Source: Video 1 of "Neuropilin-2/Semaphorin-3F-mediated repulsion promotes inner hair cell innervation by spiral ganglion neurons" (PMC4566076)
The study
The authors use sparse labelling, fixed tissue and live imaging of developing mouse cochleae to study how the peripheral processes of spiral ganglion neurons (SGNs) come to innervate inner hair cells (IHCs) and outer hair cells (OHCs).

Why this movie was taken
Fixed samples show only where fibres end at each age, not what a given fibre does. A cochlear explant carrying Neurog1-CreERT2, Rosa-tdTomato and Atoh1-nGFP, with no mutation or drug treatment mentioned, was filmed by spinning disk confocal microscopy for about 20 h. The methods give 10 to 20 min intervals. Such explants were started at E15.5 or E16.5; the exact age here is not stated. Upper panel: tdTomato alone (white), in a small subset of SGNs. Lower panel: the same field with Atoh1-nGFP (green), marking hair cells. Labels indicate SGNs, IHCs and OHCs. The right side is black. Orange dots are added by the authors to point out certain SGN processes. No clock or scale bar is visible in the first and last frames.

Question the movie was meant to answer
How do individual SGN processes behave over time relative to the IHC and OHC regions?

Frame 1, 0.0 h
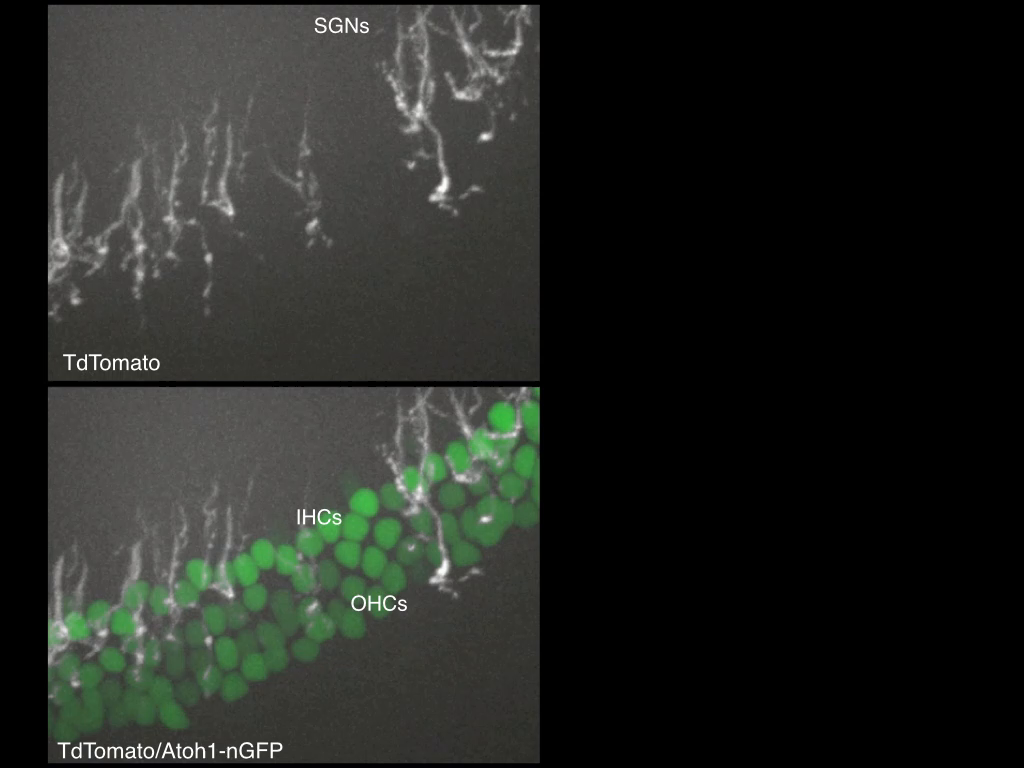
The peripheral processes of spiral ganglion neurons (SGNs) are arriving at the developing organ of Corti and spreading among their possible targets. In the mature cochlea, about 95% of SGNs are type I, each contacting a single IHC. The few type II neurons pass the IHCs, cross the tunnel region, usually turn toward the base and contact many OHCs. Sparse Neurog1-CreERT2 recombination lets single tdTomato fibres be followed, while Atoh1-nGFP nuclei map the hair cells: a brighter IHC row on the neural side, with several mostly dimmer OHC rows beyond it.

At this start, the fibres run roughly parallel toward the epithelium but end at different depths. Some stop near the IHC row with broadened, forked tips. Others pass between IHCs into OHC territory as thin, beaded processes, and one thick fibre reaches about the outer OHC edge, ending in a bright, branched tip that is probably a growth cone. Hair cells are thus already arranged in bands while the nerve endings look irregular and exploratory.

Reaching the OHCs does not identify a fibre as type II: it could be a future type I neuron overshooting. The movie can test whether such fibres stay, advance, turn or retract.

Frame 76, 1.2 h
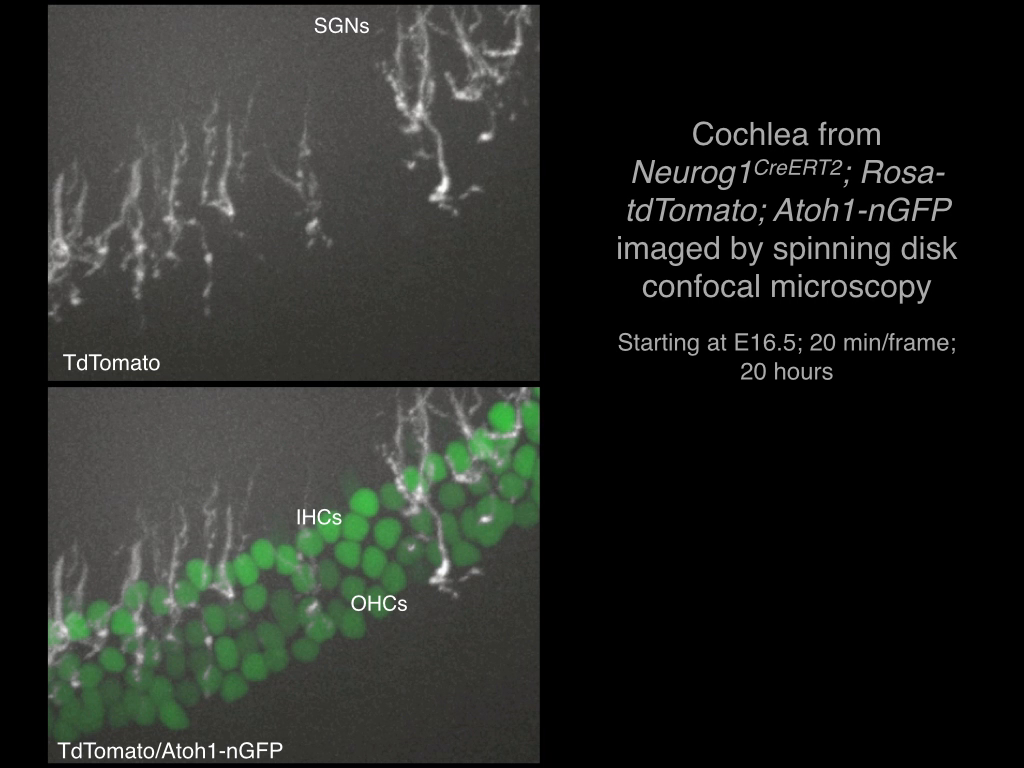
The SGN processes and hair cells show no change over this interval. Even the finest terminal branches and beads are the same, including the bright, branched tip at the outer OHC edge. Live growth cones would normally remodel within an hour, so the authors are most likely holding the opening image while their caption appears. This is therefore not evidence that the fibres are stable, and the labelled 1.2 h probably does not represent elapsed time in the tissue.

The caption does settle the stage: the explant starts at E16.5, with images every 20 min for 20 h. From other work, SGN endings at this age have reached the hair cells but are still far from their mature wiring, which fits the mixed depths and forked tips here. Sampling every 20 min should show whole branches extending or withdrawing, but will miss much of the minute-scale probing by filopodia.

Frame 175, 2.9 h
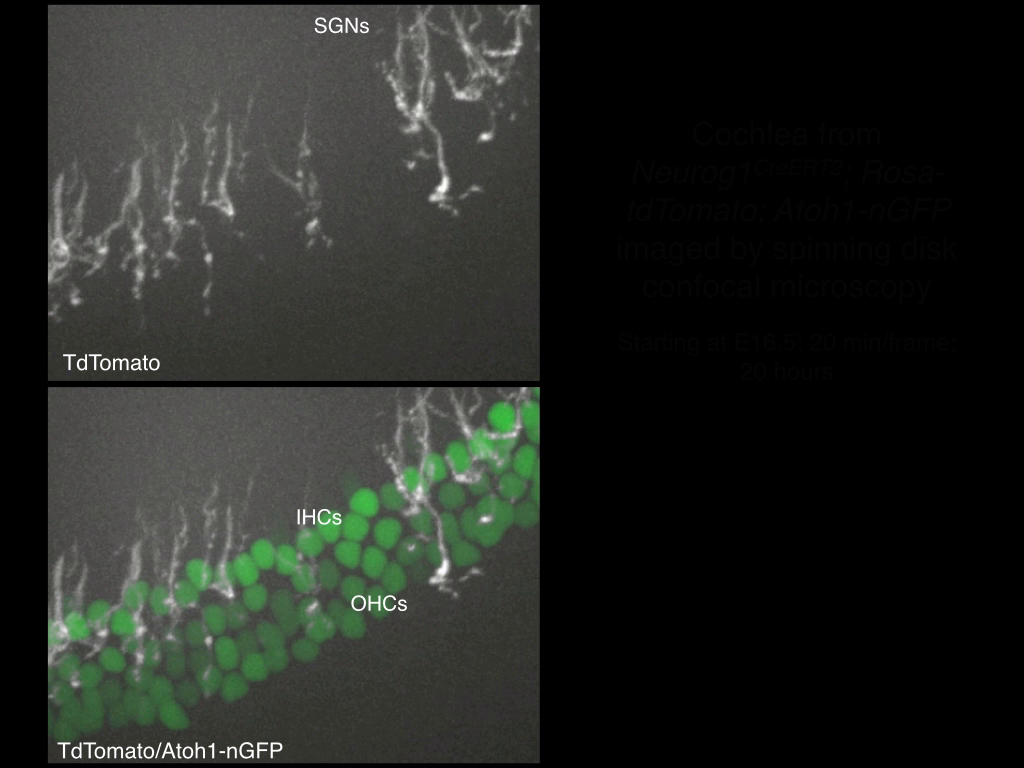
The SGN processes and hair cells still show no change: every branch tip, bead and Atoh1-nGFP nucleus matches the opening image, while only the authors' caption fades out. This strengthens the earlier reading that a single time point is being held, because growth cones, fine side branches and hair cell nuclei would not all stay fixed through several 20 min samples in living tissue. The interval therefore says nothing about whether the fibres among the OHCs are stable, and the tissue is probably still at its E16.5 starting point.

This arrangement remains the baseline for what follows: forked endings near the IHCs, thin beaded processes among the OHCs, and the thick fibre with its branched tip at the outer OHC edge.

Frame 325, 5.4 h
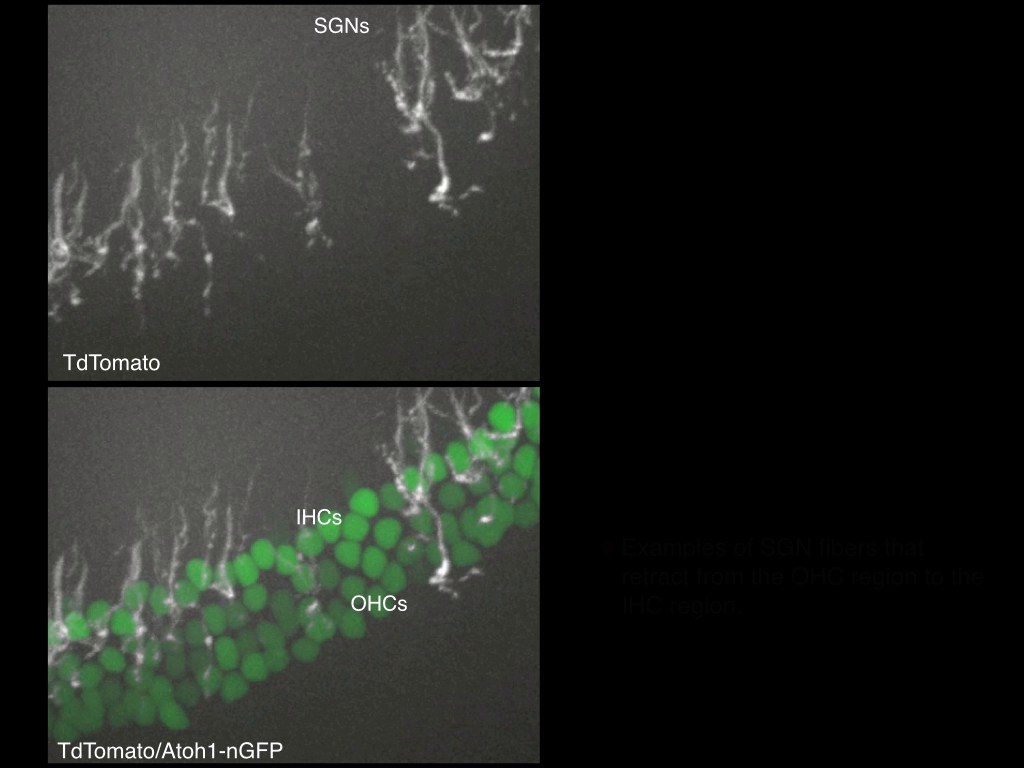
The SGN processes and hair cells still look exactly as they did at the start, so no retraction has been seen yet. The authors are still holding the opening image, this time to mark three processes and state that they withdraw from the OHC region to the IHC region.

The marked processes are two thin, beaded fibres extending deep among the OHCs and a shorter branch beside the thick fibre, ending in a bright bead about two nuclei beyond the IHCs. If they do withdraw, entry into OHC territory would be reversible, which fits the earlier idea of future type I neurons overshooting and being corrected. Such a withdrawal could reflect a repellent cue in the OHC region that collapses the growth cone's actin, or a failure to form stabilising contacts there; this movie alone could not separate the two. The thick fibre at the outer OHC edge is not marked, so its fate remains open and it makes a useful comparison.

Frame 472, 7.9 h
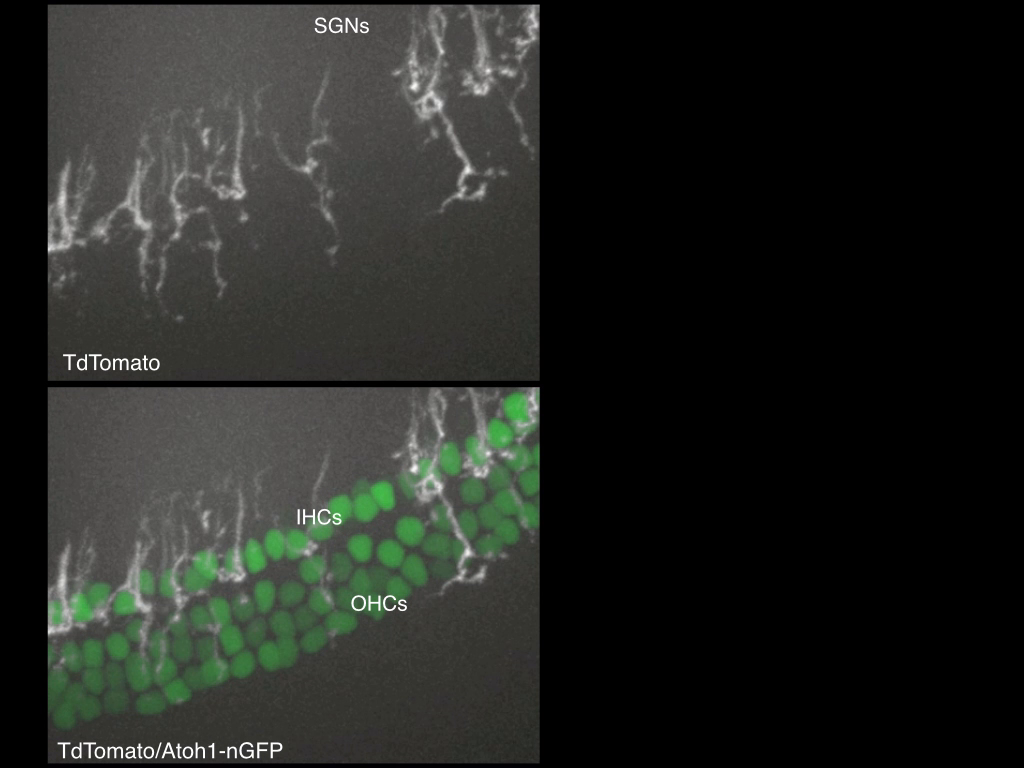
The live sequence has now begun, and over about 3 h of tissue time the SGN processes explore OHC territory rather than retreat from it as a group. The thick fibre keeps its position at the outer OHC edge, but its compact tip opens into thin branches that spread along that edge in both directions. The fibre near the middle of the row replaces its clustered beads with a longer, continuous process among the OHCs.

On the left, both marked long processes remain among the outer OHCs, and one gains a partner. A stub at what looks like its fork just past the IHCs grows to the outer OHCs within about 1.5 h, so one neuron probably tests two OHC sites at once. The short marked branch beside the thick fibre re-forms several times, then shrinks to a stub nearer the IHCs while the nuclei around it stay visible. This may be the first withdrawal. Branches that form and disappear while their parent shafts persist suggest local growth-cone actin remodelling, with microtubules probably supporting the shafts.

The Atoh1-nGFP nuclei shift too: the IHCs form a neater row, with a clearer gap before the OHCs, where pillar cells would be expected. This could be tissue rearrangement or a changed focal plane, so fibre depth is best judged against neighbouring hair cells.

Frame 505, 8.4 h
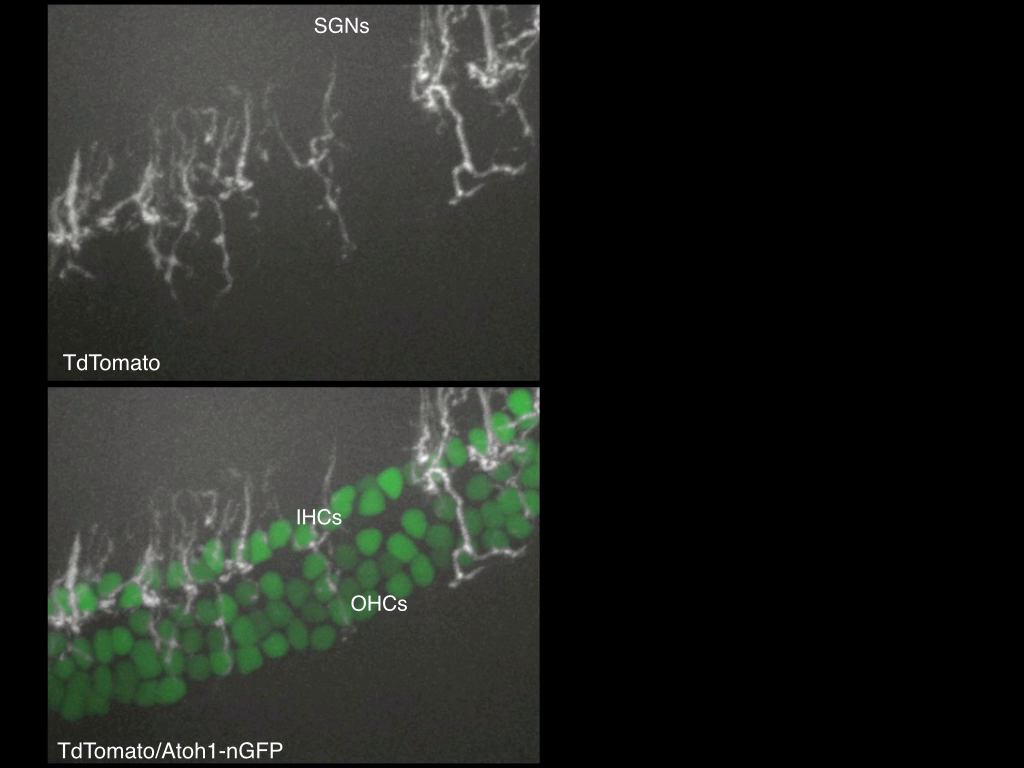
One marked SGN process now probably starts to leave OHC territory. The leftmost marked fibre, which had reached the outer OHCs since the start, shortens by nearly two OHC nuclear widths in about 40 min and stays short, ending among the inner OHCs. The nuclei around it keep their brightness and the process beside it still reaches the outermost row, so focus explains this poorly; its growth cone has probably collapsed. It has not reached the IHCs.

The other long processes hold. The second marked one pokes just past the outermost row and then draws slightly back, while the newer branch beside it reshapes its distal twigs. Neighbouring fibres thus behave differently in the same region at the same time, which argues against one tissue-wide retreat signal.

At the outer OHC edge, the thick fibre turns its irregular spray into a two-armed fork. One arm loses its fine trailing end and becomes short and stout, while the other lengthens along the edge. Turning along the row rather than growing further outward resembles early type II behaviour in other work, but without the base-apex direction this is only a possibility.

The labels understate this interval: at 20 min per sample, it spans about 80 min.

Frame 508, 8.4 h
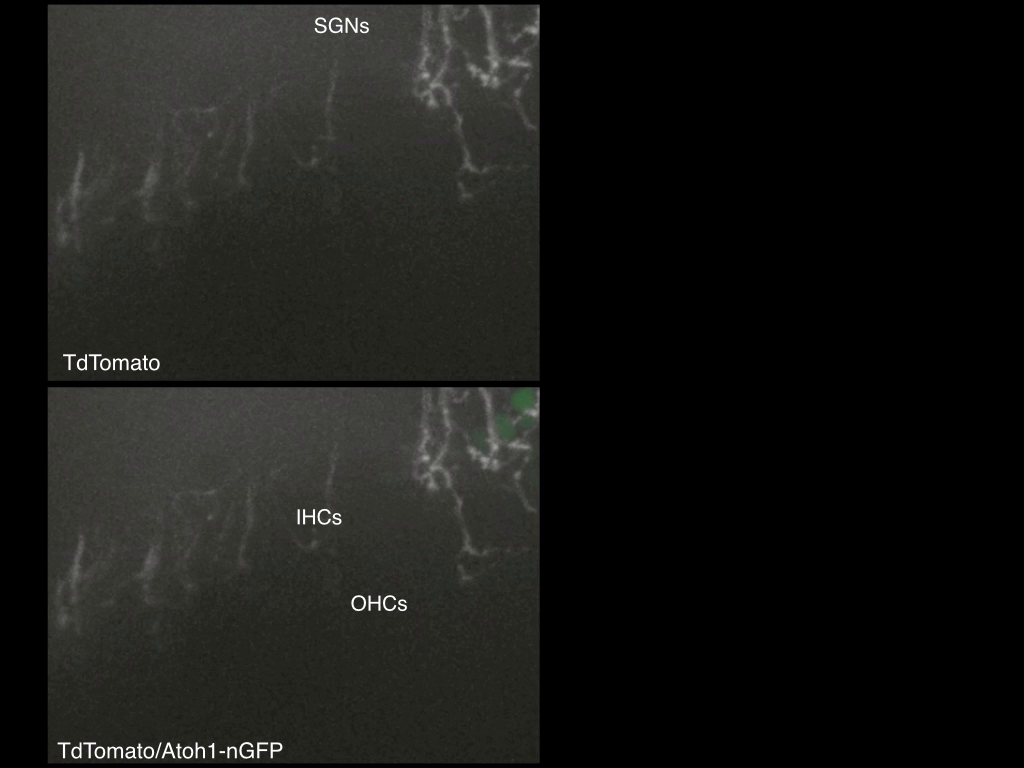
The hair cells and SGN processes have probably not changed much here. Nearly all Atoh1-nGFP nuclei disappear at once, leaving only a few dim ones at one end of the row, and IHCs and OHCs would not all lose a nuclear reporter together within about one 20 min sample. The tissue has more likely drifted or tilted out of the focal plane. Some fibres stay visible without nuclei, which suggests the plane now lies below the nuclei, near the hair cell bases where SGN processes run.

The apparent loss of the thin processes among the OHCs therefore cannot count as withdrawal: their parent shafts beside the IHCs dim too. Where the tissue stays closest to focus, the thick fibre keeps its shaft and two-armed fork, its longer arm faintly traceable along the OHC edge. Any real retraction must be judged once the hair cell nuclei return, and this strengthens the earlier caution that focus could hide the short marked branch.

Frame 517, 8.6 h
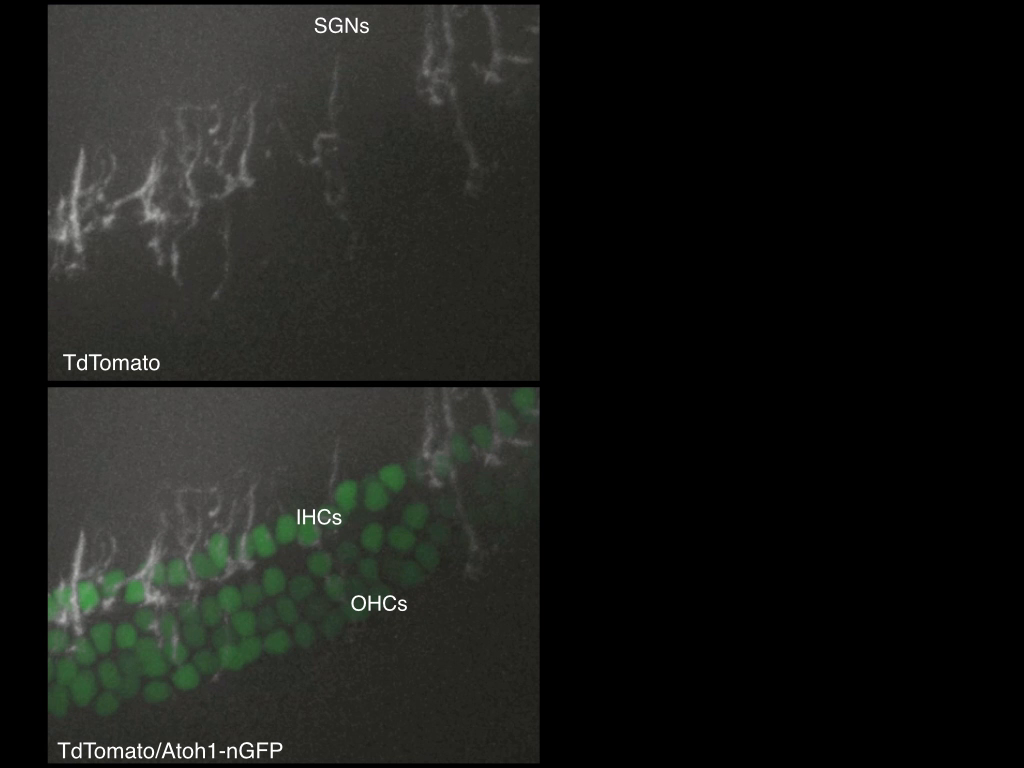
The hair cells and SGN processes come back into view together in a single step, so the previous disappearance was a loss of focus, not loss of Atoh1-nGFP or withdrawal of nerve endings. The IHC row and the OHC rows reappear in order, and the hair cells could not have rebuilt nuclear reporter this fast.

Several SGN processes still occupy OHC territory: short, beaded endings lie among the OHCs on the left, one thin process reaches just past the outermost row, and the fibre near the middle keeps a faint, beaded extension. Their shafts and forked endings beside the IHCs also return, so none of these fibres has clearly pulled back to the IHCs.

The thick fibre now shows the opposite problem. Its shaft still extends outward, but the long arm is no longer traceable, while the shaft and neighbouring nuclei are also dim. That arm may simply be out of focus, so its retraction cannot be inferred.

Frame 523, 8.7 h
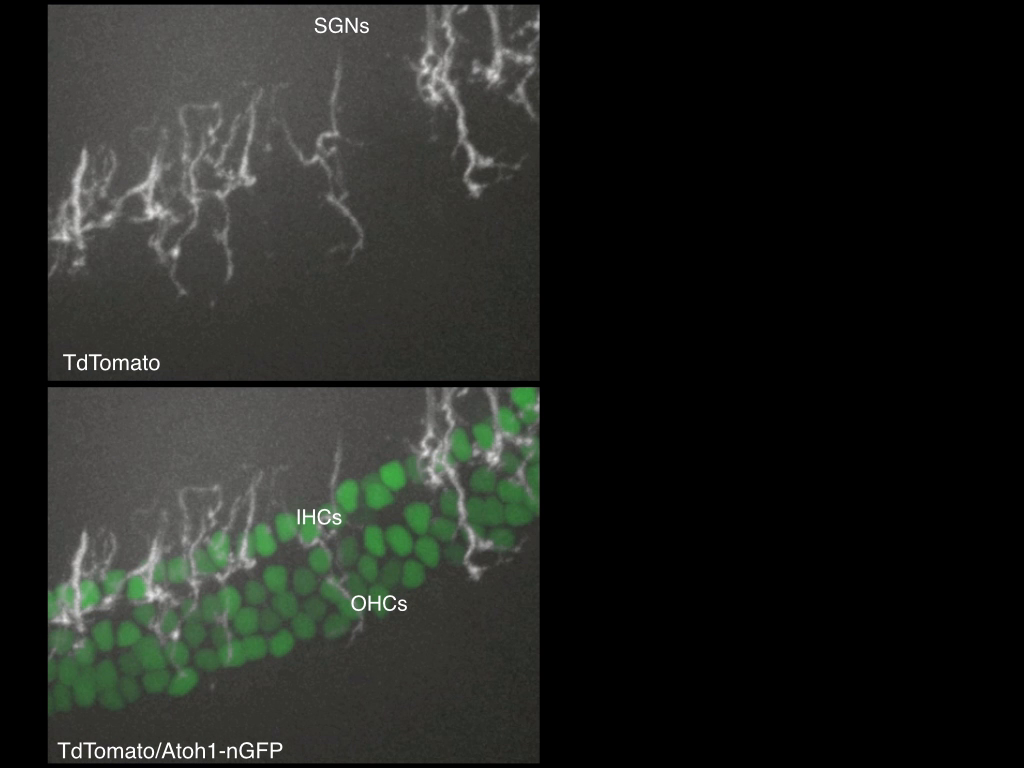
The SGN processes have kept their foothold among the OHCs. The thick fibre again shows its two-armed fork at the outer OHC edge, one arm short and stout, the other thin and twigged along the row. Its shaft and the neighbouring Atoh1-nGFP nuclei sharpen in the same single step, so the arm's earlier absence was a focus loss, not retraction. The middle fibre likewise returns as a continuous process ending in a small fork near the outermost OHCs.

On the left, where the nuclei changed less, real remodelling is more believable. The marked process that had poked past the outermost row now ends about one nucleus width short, leaving a faint speck near its former tip, while the newer branch beside it forms a continuous, beaded process reaching that row. In earlier samples these two seemed to leave the same fork just past the IHCs, so their opposite behaviour suggests control at each tip rather than a tissue-wide retreat signal. The leftmost marked process stays short, ending among the inner OHCs, so its shortening before the focus loss has not reversed.

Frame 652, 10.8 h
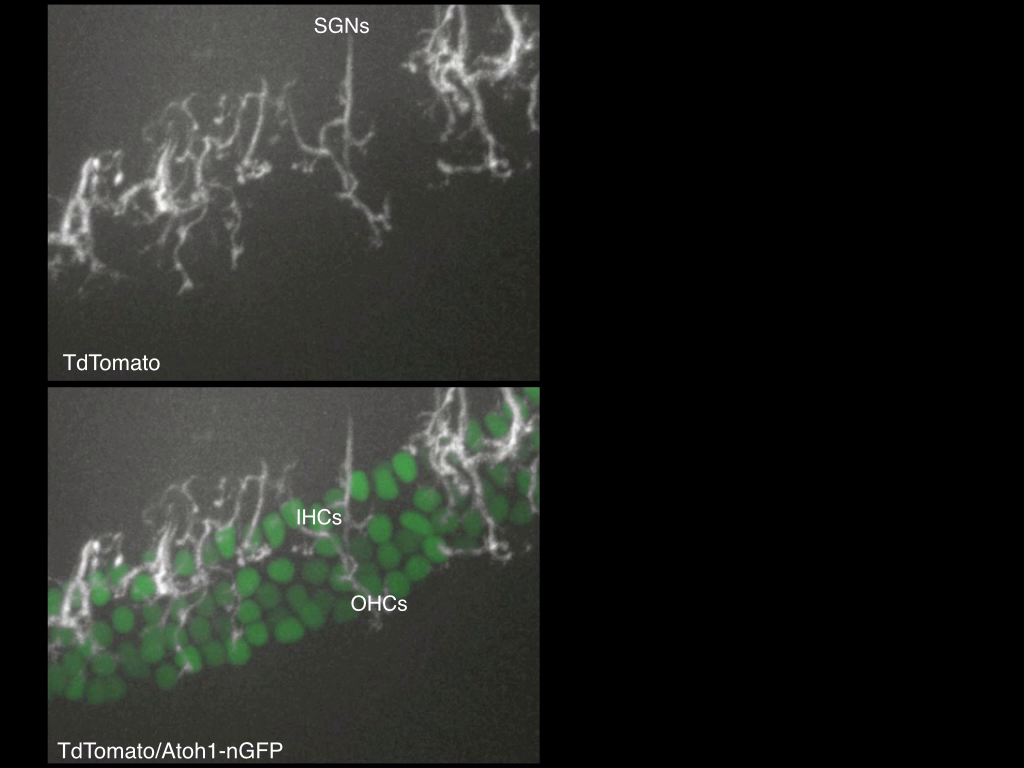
The leftmost marked SGN process now completes its withdrawal from OHC territory over this long interval, about 5.7 h of tissue time. It first forms a loop with the branch beside it among the inner OHCs, then disappears from among them, leaving a bright, bulbous ending beside the IHCs. Nearby Atoh1-nGFP nuclei stay visible, so this is probably real retraction, with the growth cone's membrane and cytoskeleton gathering into the bulb. Only a fine twig later returns near that site.

Its neighbours show that retreat need not be final. The branch in the loop draws back to the inner OHCs, then regrows to the outermost row, while the other marked long process curves along and past that row before shortening. Beside the thick fibre, the ending that had lost its short marked branch sends a beaded branch back among the OHCs.

The thick fibre reverses its preferred direction along the outer OHC edge. Its arm pointing away from the middle fibre shrinks to a small curled tip, while an arm toward the middle fibre lengthens and becomes stout. This is probably competition between branches of one fibre, and it weakens the earlier hint of type II-like turning. The middle fibre reshapes its fork near the outermost OHCs.

